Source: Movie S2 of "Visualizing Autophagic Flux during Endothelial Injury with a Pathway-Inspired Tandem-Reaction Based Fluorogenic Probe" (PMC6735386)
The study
The authors made a small-molecule probe, AFG-1, meant to report autophagy. It is designed to become fluorescent on reacting with peroxynitrite and to respond further to acid. They test it in solution, in cultured endothelial cells and in the brains of live mice with or without light-induced vessel blockage (photothrombosis).

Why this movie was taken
It is the negative control for Movie S1, which films mice with brain microvessel injury; here the mice had no such injury. In vivo two-photon imaging of the cortex of an anaesthetised adult mouse (C57BL/6), about 200 µm below the surface according to the Movie S1 legend. Green: AFG-1, injected into the cortex. Red: mRFP-LC3, a marker of autophagic vacuoles, delivered by adenovirus. The methods also mention Texas Red dextran in the blood; whether it contributes to the red here is unclear. Single panel with grid; scale bar 30 µm. 25 frames; the printed clock, partly overprinted, runs from 0 to about 78 s. The coloured bar at lower right is a time bar.

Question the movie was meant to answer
What do the AFG-1 and mRFP-LC3 signals look like over time in cortex without vessel injury?

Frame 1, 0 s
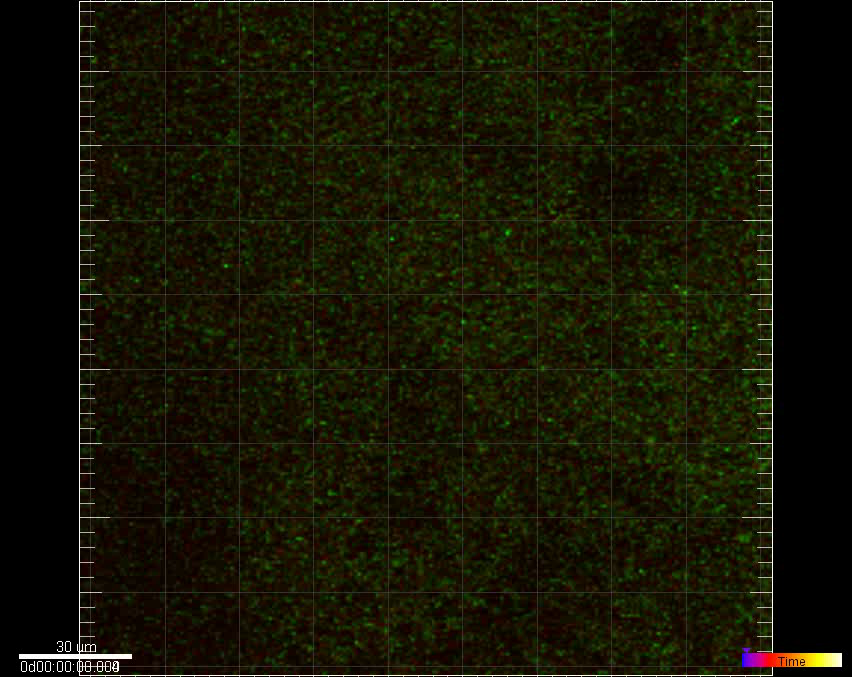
The uninjured cortex is at rest here, with neither marker showing clear autophagy. At roughly 200 µm depth, the tissue is mostly upper-layer neuropil, a felt of axons, dendrites, synapses and glial processes around scattered cell bodies and fed by capillaries. In healthy brain, basal autophagy is known to clear worn proteins and organelles, but autophagosomes are few because lysosomes digest them quickly. LC3 stays mostly diffuse in the cytosol until it is lipidated onto forming autophagosomes, where mRFP-LC3 would gather into puncta. Peroxynitrite forms when nitric oxide meets superoxide, and ischaemic endothelium can make much of both. AFG-1 should therefore light up under that stress and respond further in acidic autolysosomes. This control asks whether either signal appears without vessel injury.

At the start, AFG-1 gives only faint, scattered speckle with a few brighter specks, and mRFP-LC3 is weaker still, with no clear puncta overlapping AFG-1. No cell body or vessel wall stands out; the dimmer patches could be somata, vessels or uneven probe or illumination. Most speckle is near pixel size, so detector noise probably contributes. The dimness fits low peroxynitrite and little autophagy, but poor probe spread or sparse viral expression would look the same.

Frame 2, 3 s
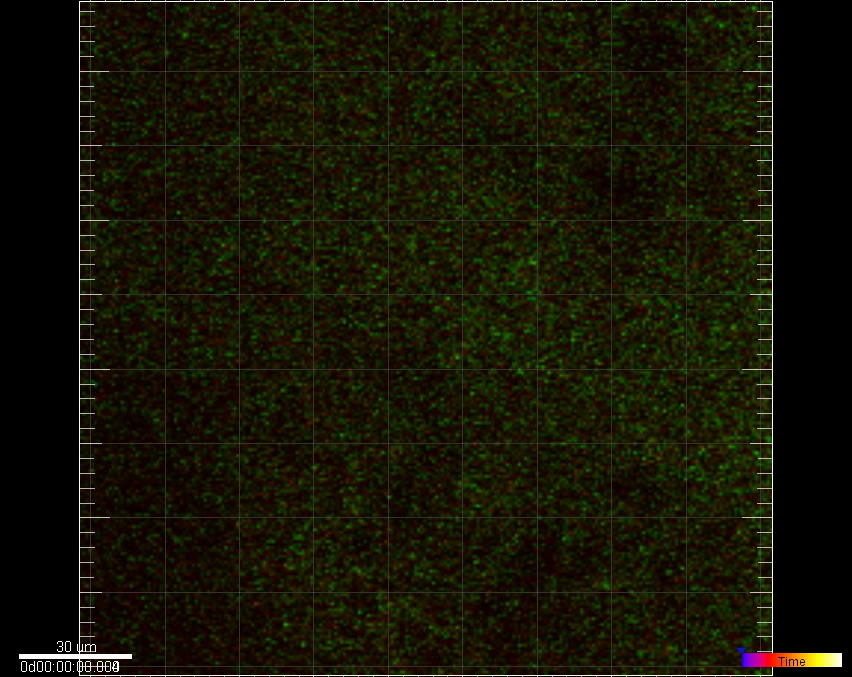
The uninjured cortex stays quiet over these three seconds, with no sustained rise in AFG-1 and no mRFP-LC3 gathering into puncta. In cultured cells an autophagosome takes minutes to form and mature, so an interval this short tests the stability of the signal more than autophagic flux.

The few brighter AFG-1 specks seen at the start are not found in the same places now. An autolysosome would not normally be digested that fast, so they were probably noise, although a vesicle moving or tissue shifting out of the focal plane could also lose them. The slightly stronger AFG-1 haze in parts of the tissue is within frame-to-frame flicker and does not show new peroxynitrite.

The dim patches do persist, including one roughly 15–20 µm across. That size would suit a neuronal soma or a vessel cut across, excluding the probe, but neither marker outlines a membrane or vessel wall to decide.

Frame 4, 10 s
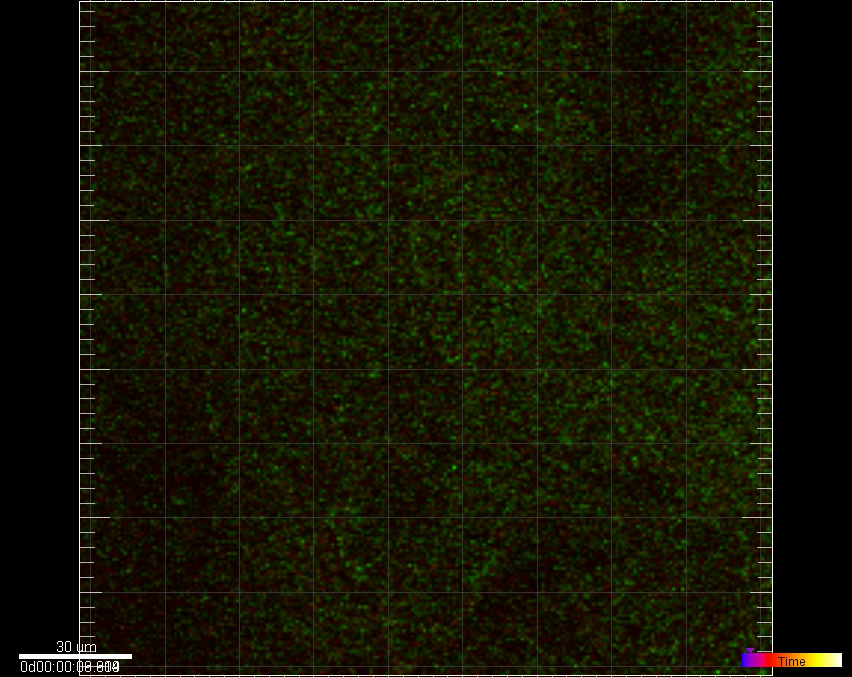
The uninjured cortex shows no autophagic response over these seven seconds. AFG-1 does not build up anywhere, and mRFP-LC3 stays faint without clear puncta. In healthy tissue, peroxynitrite survives only milliseconds before carbon dioxide and peroxiredoxins consume it, so little should reach the probe. If AFG-1's reaction with peroxynitrite is irreversible, as is usual for such probes, even slow production would add up as a lasting rise, and none is visible yet.

The compact AFG-1 specks at 6 s are not a biological event: that frame repeats the image from 0 s, speck for speck, so the same specks seem to return after vanishing at 3 s. This interval therefore offers only 3 s and 10 s as new views, and the specks are absent from both. They do not behave like lasting autolysosomes. The broad dim patches hold their places, which makes sideways tissue drift a weaker explanation for the lost specks and favours noise. The AFG-1 haze also stays stronger on one side of the tissue, probably from uneven probe spread or illumination rather than local oxidative stress.

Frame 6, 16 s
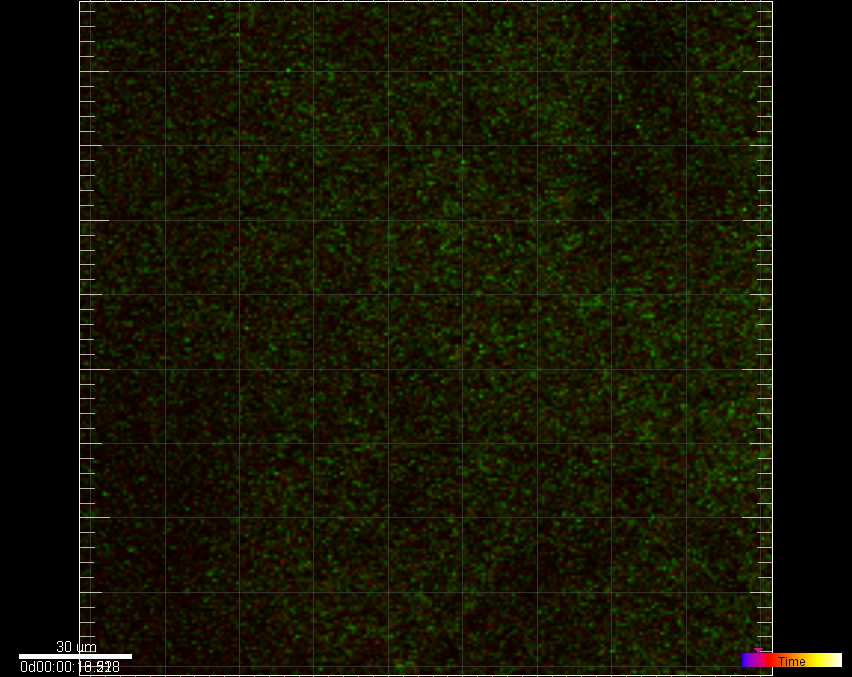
The uninjured cortex remains quiet, with no lasting rise in AFG-1, but not every bright spot is fleeting. The compact AFG-1 specks that stand out at 10, 13 and 16 s each lie in different places and behave like noise. Two much fainter spots, however, recur in the same places across the frames so far. One is an mRFP-LC3 patch a few micrometres across near the middle of the tissue, with weaker AFG-1. The other is an AFG-1 granule about 2 µm across on the side with stronger haze, with weaker mRFP-LC3. Both are close to background in any one frame.

Healthy neurons and glia always contain lysosomes, so these could be basal autolysosomes. They could also be autofluorescent lysosomal residue shining in both channels, which the markers alone cannot exclude.

A small mRFP-LC3 speck at 16 s has no counterpart at 13 s, so it is probably noise. The clearest dim patch, near the tissue edge, keeps its place, so the imaged plane is probably steady.

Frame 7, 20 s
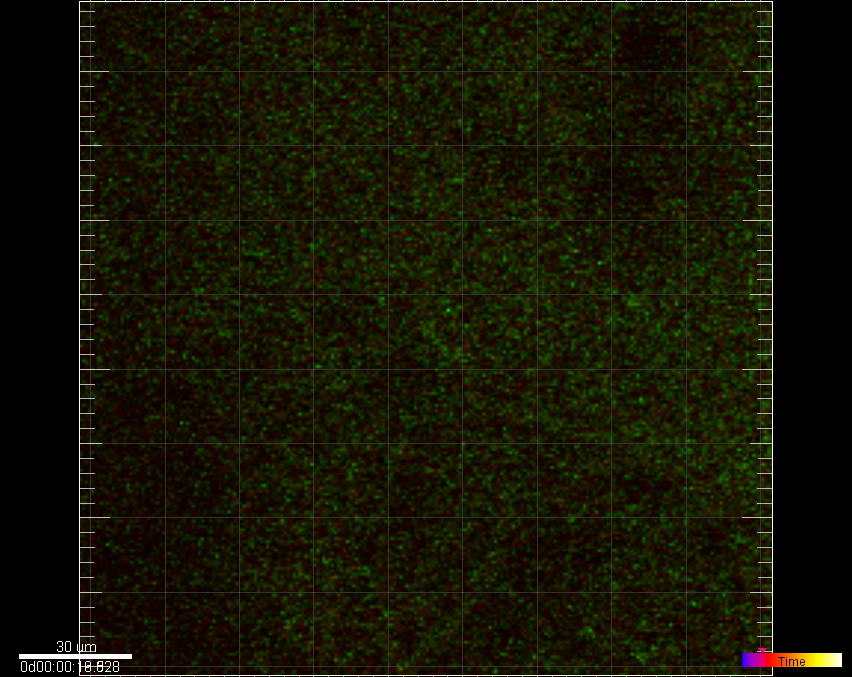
The uninjured cortex still shows no autophagic response: AFG-1 stays at its low, flickering level. The mRFP-LC3 speck seen at 16 s is gone, and a new compact AFG-1 speck in the middle of the tissue has no counterpart at 16 s and no matching mRFP-LC3, so both are probably noise. The faint recurring patch near the middle of the tissue is different, because it is still in place and now shows both signals.

What is missing limits how far this control can be pushed. A cell expressing mRFP-LC3 well would normally show a diffuse cytosolic glow even without autophagosomes, yet no soma or process is filled here. Expression in this plane is therefore probably weak or absent. The scarcity of puncta is then only weak evidence of low autophagy, and the recurring patch may not be mRFP-LC3 at all.

Mouse cortical capillaries typically lie a few tens of micrometres apart, so several should cross a field this wide (about 185 µm). None appears as a bright lumen, so Texas Red dextran probably adds little signal, and the persistent dim patches could still be unlabelled vessels or somata.

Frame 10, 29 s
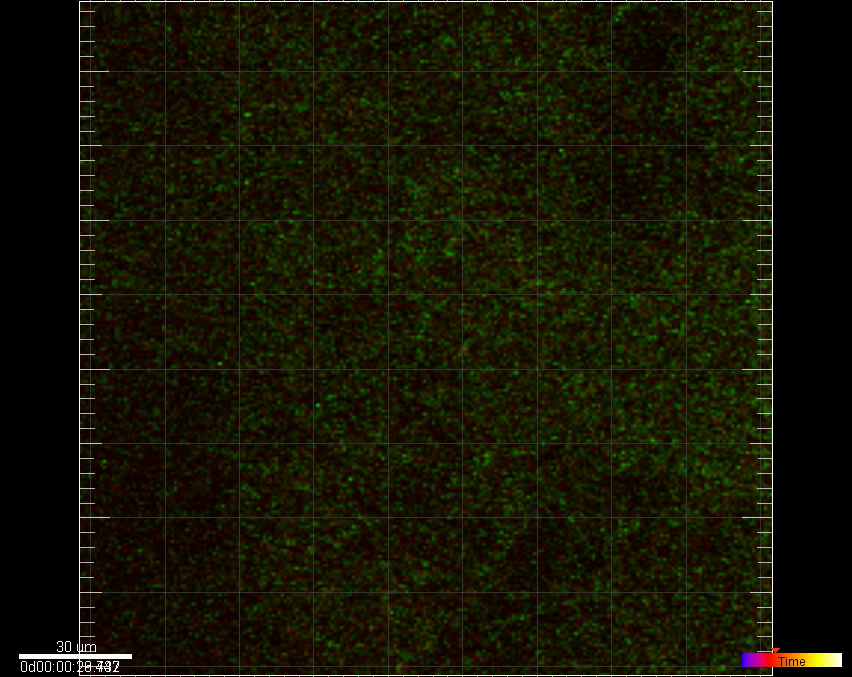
The uninjured cortex shows no autophagic response over these nine seconds, but its faint fixed spots persist. The patch near the middle of the tissue stands out in mRFP-LC3 at 26 and 29 s with some AFG-1. The smaller granule is among the brightest AFG-1 spots at 29 s, with weaker mRFP-LC3. A third patch, about 5 µm across on the side with stronger haze, also recurs with both signals. They behave like structures held in the plane, as a settled lysosomal cluster would. The compact AFG-1 speck at 20 s and a lone mRFP-LC3 speck at 23 s do not last.

The steadiness also bears on the experiment itself. Intense two-photon scanning can generate reactive oxygen species, and injecting a probe can activate microglia, which in other work can produce both nitric oxide and superoxide. Either could oxidise AFG-1, yet its mean level has changed by only about 2%, with a similar small change in mRFP-LC3. That argues against a strong imaging-driven burst, but not against slow oxidation balanced by photobleaching.

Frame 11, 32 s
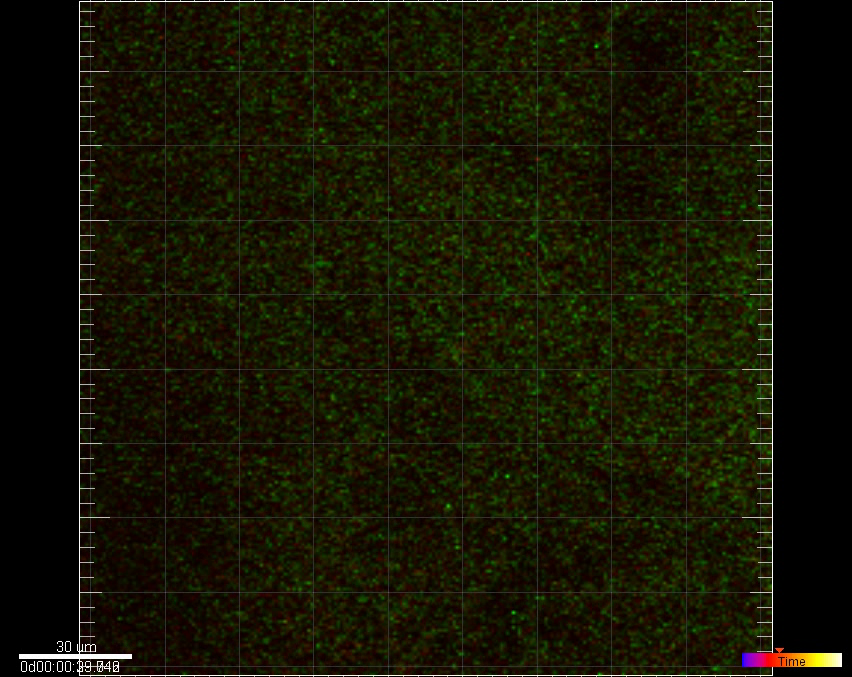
The uninjured cortex remains quiet, with no tissue-wide rise in AFG-1 over these three seconds. The three faint fixed spots show no new build-up: the central patch and the compact granule both remain above background. The AFG-1 specks that stand out most now were not in place at 29 s and have no matching mRFP-LC3. A tiny mRFP-LC3 speck is equally isolated, away from any AFG-1 speck.

Vesicle transport could in principle explain such arrivals. In cultured neurons, autophagosomes run along microtubules at roughly 0.5 µm/s, so a moving one should shift only a micron or two between these frames. The new AFG-1 specks have no obvious predecessor that close, which makes sideways transport less likely and favours noise, though a vesicle rising into the focal plane would look the same.

AFG-1 haze stays stronger on the same side and the edge patch stays dim, so the uneven background is stable and still shows no local peroxynitrite burst.

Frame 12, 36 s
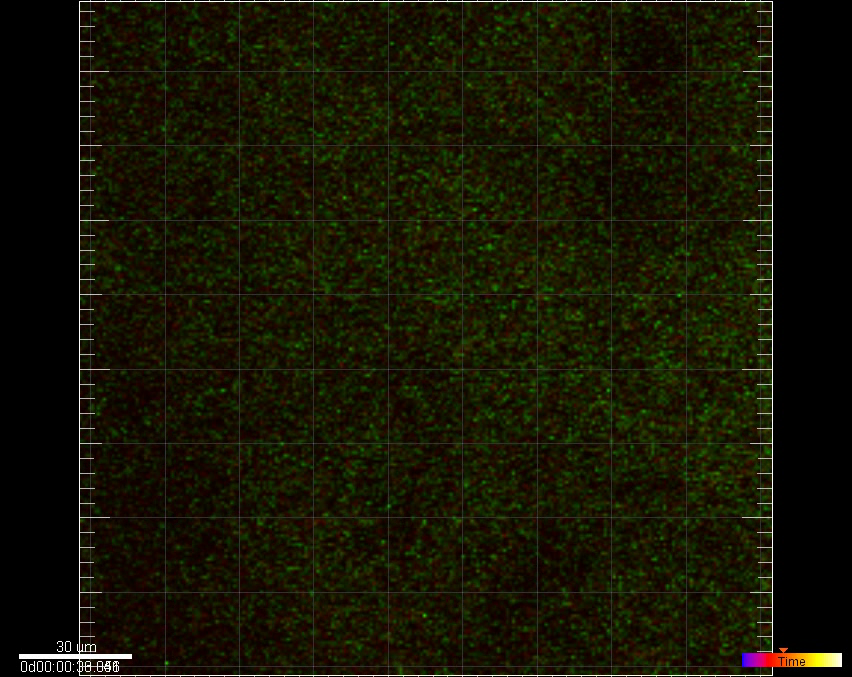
The uninjured cortex shows no visible change over these four seconds. AFG-1 stays within its usual flicker, and the central patch keeps its place in mRFP-LC3 with weaker AFG-1. The compact AFG-1 specks at 32 s are gone, as are the isolated mRFP-LC3 specks. A vesicle rising into the focal plane would have had to leave it again within one frame interval, so noise is now the likelier reading for those.

The quiet fits what is known of unstressed vessels. Healthy endothelium makes nitric oxide steadily, but superoxide dismutase keeps superoxide scarce, so little peroxynitrite forms. Ischaemia can upset that balance by uncoupling nitric oxide synthase and disturbing mitochondria. No endothelium can be identified here, so this remains a likely explanation rather than something the movie shows.

The edge patch and a broader dim area near it both persist, which suggests stable tissue structure or uneven probe rather than a changing cell response.

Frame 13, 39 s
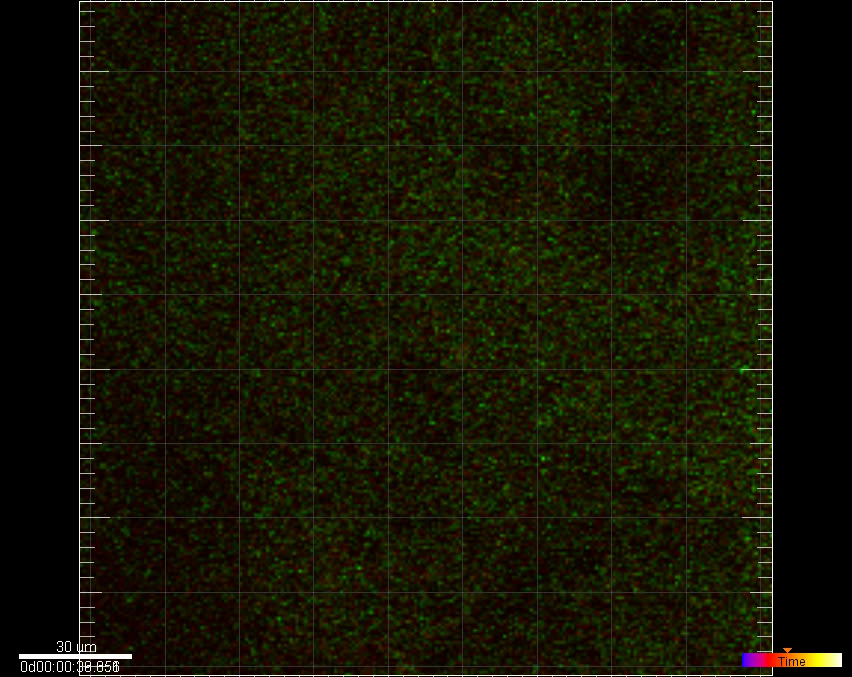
The uninjured cortex still shows no autophagic response over these three seconds: AFG-1 remains within its usual flicker, and mRFP-LC3 adds no new lasting spot to the central patch, which is still in place. Two compact AFG-1 specks stand out now, one within the tissue and one at its margin, but neither was visible at 36 s and neither has matching mRFP-LC3. A single appearance cannot separate a vesicle entering the plane from noise.

The missing mRFP-LC3 match matters because mRFP, unlike GFP, is known to keep fluorescing in acidic lysosomes. Acidification alone should therefore not hide mRFP-LC3 in an autolysosome where AFG-1 lights up, although weak expression or later digestion of the marker could. The same property makes acid quenching a poor explanation for the earlier vanishing mRFP-LC3 specks, leaving noise as the likelier one. It also means the stronger mRFP-LC3 of the central patch would be compatible with an acidic compartment.

The dim areas persist, so the tissue background appears stable.

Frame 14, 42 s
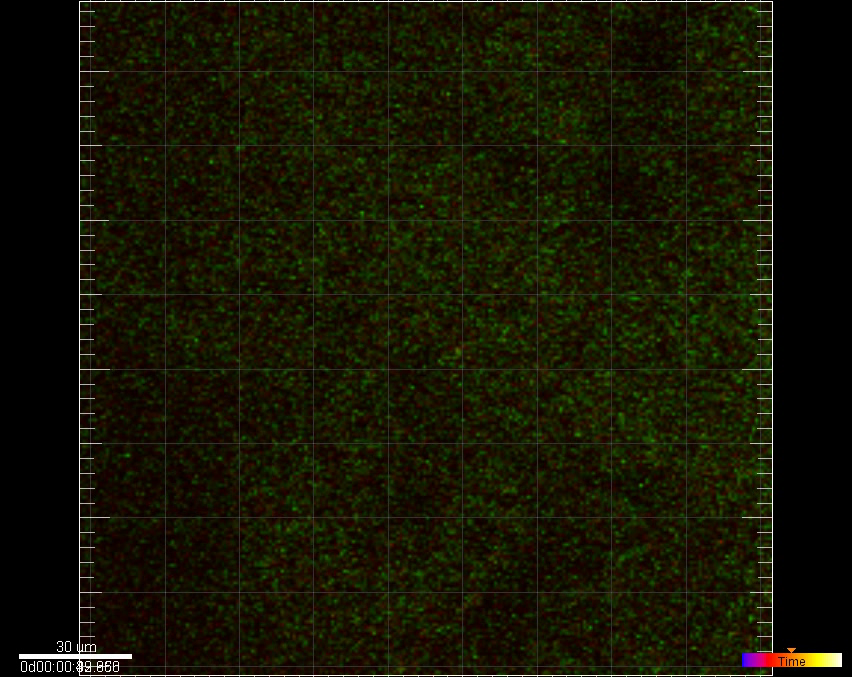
The uninjured cortex still shows no autophagic response: AFG-1 has not risen beyond its usual flicker. Both compact AFG-1 specks from 39 s are gone, including the one at the tissue margin, so they also behave like noise.

The central patch is now clearer, with mRFP-LC3 and AFG-1 both raised across a few micrometres. It is not new, because its mRFP-LC3 was at least as strong at 39 s and has marked the same place since the start. Chance overlap is therefore unlikely. It could be a cluster of basal autolysosomes, but autofluorescent lysosomal residue such as lipofuscin is a serious alternative. In C57BL/6 mice about 40% of cortical neurons were reported to carry autofluorescence by 3 months, and lipofuscin emits across roughly 460–630 nm [PMC10067636], which covers both markers.

A short, faint AFG-1 streak in the lower tissue could suggest a fine process, but it has no clear counterpart at 39 s. The dim areas persist, so the plane still looks steady.

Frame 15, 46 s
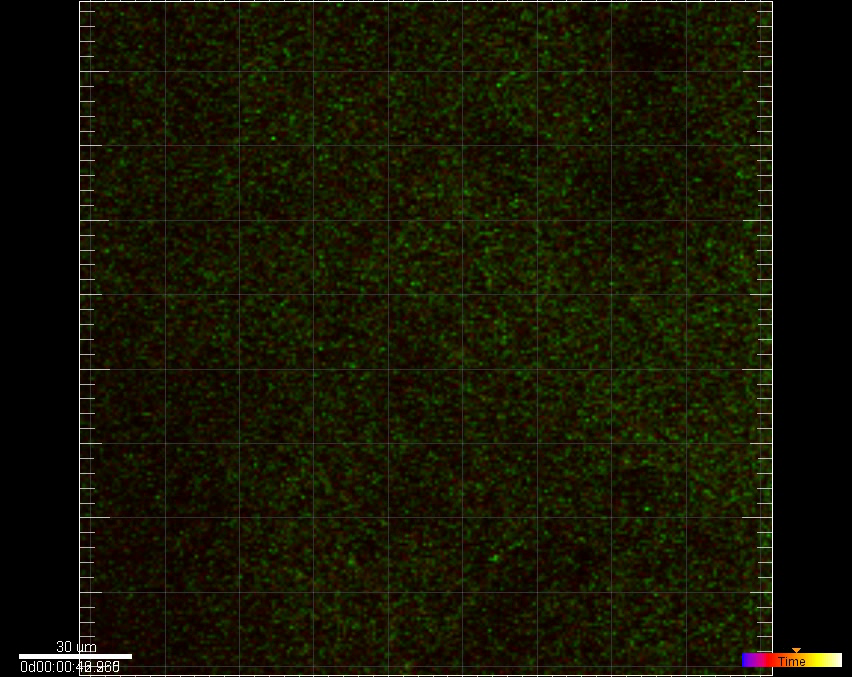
The uninjured cortex still shows no autophagic response over these four seconds. The central patch is dimmer than at 42 s but stays above background in both signals. A settled autolysosome cluster or a lipofuscin granule would remain in place like this, with detector noise making it flicker, and the frames cannot choose between them.

The streak from 42 s is gone, but the lower tissue does contain a lasting linear structure. A narrow oblique line, about 25 µm long and a few micrometres wide, is faintly brighter in both signals and borders a broad dim band; one of the strongest AFG-1 specks now lies on it. It could be a vessel wall beside its unlabelled lumen, or a glial or neuronal process. Other compact AFG-1 specks are new and lack matching mRFP-LC3.

Quiet is expected in perfused tissue. With oxygen and glucose supplied, active mTORC1 is known to restrain ULK1, the kinase that starts autophagosome formation, whereas energy loss activates AMPK and lifts that brake. The movie does not report these kinases.

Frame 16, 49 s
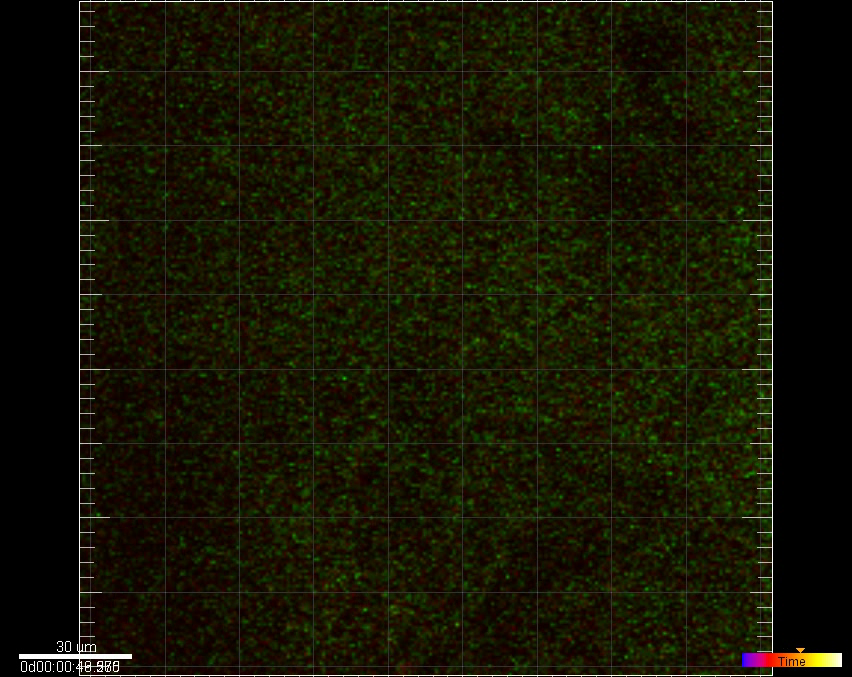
The uninjured cortex still shows no autophagic response over these three seconds: AFG-1 stays within its usual flicker. Most compact AFG-1 specks from 46 s are gone. One new speck beside the dim edge area lies about 5 µm from an earlier one. Linking them would need roughly 1.5 µm/s, fast for an autophagosome, so chance is likelier than transport. A faint patch low in the tissue shows both signals, but it is barely above background and needs to persist before it means anything.

Heartbeat and breathing are known to move living cortex by a micron or more, which could carry a small vesicle through the focal plane yet leave a 15–20 µm dim patch in view. Stable vesicles should then reappear at the same places. Most specks do not, but the compact granule and the third patch are again evident now, while the central patch is weak in this frame. Small fixed structures can therefore be followed here, and frames as a whole show no sideways shift beyond about 0.5 µm. Noise remains the better reading for specks that never return.

